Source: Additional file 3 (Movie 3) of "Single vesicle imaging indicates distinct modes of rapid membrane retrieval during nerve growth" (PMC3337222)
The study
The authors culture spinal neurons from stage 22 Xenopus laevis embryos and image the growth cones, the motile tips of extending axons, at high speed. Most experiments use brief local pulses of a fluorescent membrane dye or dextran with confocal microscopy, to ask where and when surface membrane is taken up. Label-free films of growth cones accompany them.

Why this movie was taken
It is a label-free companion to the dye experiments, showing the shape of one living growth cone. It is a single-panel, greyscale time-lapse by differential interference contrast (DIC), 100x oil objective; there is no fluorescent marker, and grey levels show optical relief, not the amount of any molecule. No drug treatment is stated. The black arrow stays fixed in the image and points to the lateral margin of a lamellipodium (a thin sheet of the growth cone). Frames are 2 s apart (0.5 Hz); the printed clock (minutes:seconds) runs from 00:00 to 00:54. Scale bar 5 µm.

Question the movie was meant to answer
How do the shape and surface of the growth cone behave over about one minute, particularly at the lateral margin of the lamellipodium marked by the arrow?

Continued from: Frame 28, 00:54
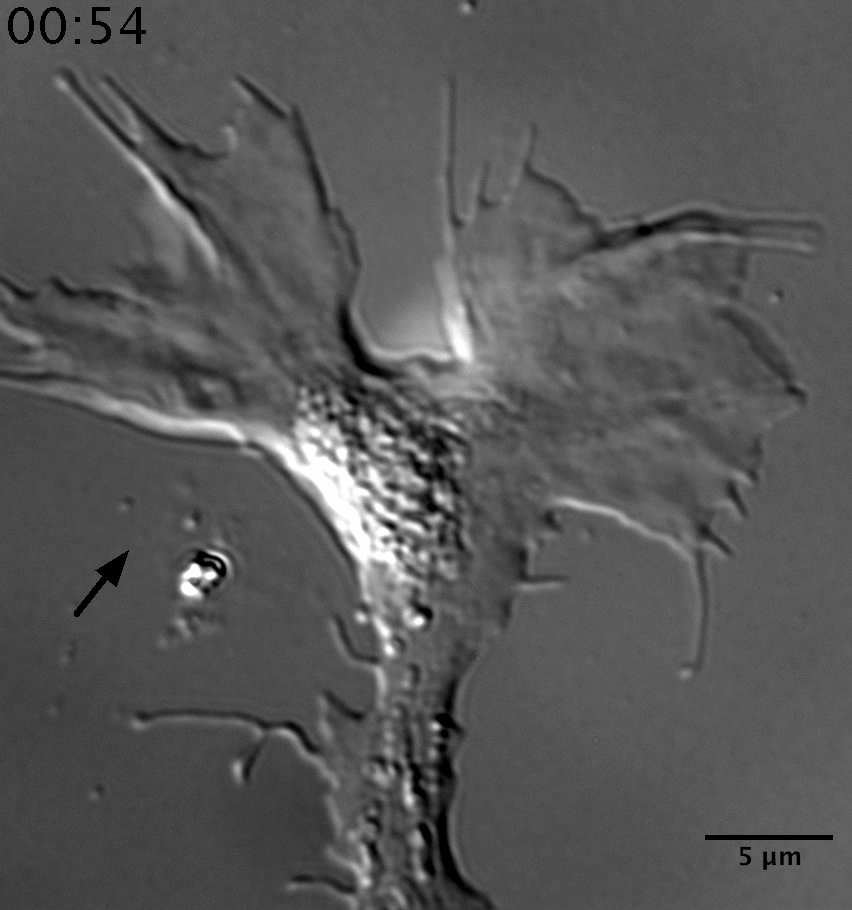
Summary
The growth cone remodels its thin, probably actin-rich lamellipodia around a comparatively stable, organelle-filled central domain. At 00:00 the lateral margin at the arrow is a short raised rim. It buckles by 00:08, becomes a straight ridge by 00:14 and joins the central domain's flank by 00:18. By 00:26 the margin has withdrawn 3–4 µm from its starting position, while its lateral corner has pushed outward, so this is folding and reshaping rather than simple collapse. From 00:24 the fold's hollow breaks up; one rounded profile about 1 µm across persists and drifts inward to 00:54, losing some contrast, with a smaller one moving beside it for a time. The ridge thins and the neighbouring veil spreads, although some fold remains.

The opposite lamellipodium loses ground distally while a new veil grows about 3 µm across its side notch from about 00:04, joining the distal sheet by 00:40. Two distal processes come together between 00:34 and 00:40, and a second strong ridge forms at their base by 00:54. Axon-shaft filopodia scarcely move, so the remodelling is local. Actin assembly, rearward flow and uneven adhesion probably produce this mixture, with folding able to reduce the outline without immediate membrane loss. DIC shows none of these molecules or forces directly.

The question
The growth cone reshapes its surface within seconds, and its lateral margin forms a ruffle-like fold that lifts, moves inward and flattens beside re-spreading sheet. The movie answers the shape question clearly: 00:00–00:18 show the fold forming, with its inward movement continuing to 00:26, and 00:32–00:54 show it thinning beside advancing veil.

For membrane behaviour the answer is only partial. The rounded profile seen from 00:24 to 00:54 could be a macropinosome-like vacuole, but it could also be a wrinkle or a pocket still open to the medium. Closure is never seen, and the profile stops about 3 µm short of the central domain. In the companion dye films, folds at a lateral margin and straight ridges on the sheet give way to fine dye-bearing spots within seconds. Similar retrieval at this fold is therefore plausible, but vesicles that small would probably escape DIC. Uptake is not shown here, and one growth cone cannot say how typical this is.

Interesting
1. The rounded profile travels about 3.2 µm inward between 00:26 and 00:54, roughly 7 µm/min (0.11 µm/s). That is close to the 0.08 µm/s reported for retrograde flow in lamellipodia of dorsal root ganglion growth cones (PMC4713067), and the neighbouring groove and a smaller profile moved with it for a time. I am fairly sure of the movement but not of its cause. Actin speckle imaging with a dextran pulse and washout would test both flow and closure.

2. On the opposite side, thin processes meet twice: two at the lateral tip join into one filopodium by 00:22, and two distal ones close together by 00:40, where a ridge then builds. The lateral filopodium goes on to swing rearward, its base sliding about 5 µm toward the axon neck from 00:26 to 00:54. The contacts and the sweep are clear; whether contact causes the fold, and whether lost adhesion or lateral actin flow carries the filopodium, are guesses. A dye pulse timed to a contact, with labelled adhesions, could separate these.

3. The distal notch between the two lamellipodia deepens by about 3 µm and becomes a smooth arc by 00:40. This could begin a split into two lobes, before branching or turning, or be a passing retraction. My confidence is low; longer films with labelled microtubules would show whether both lobes are invaded.

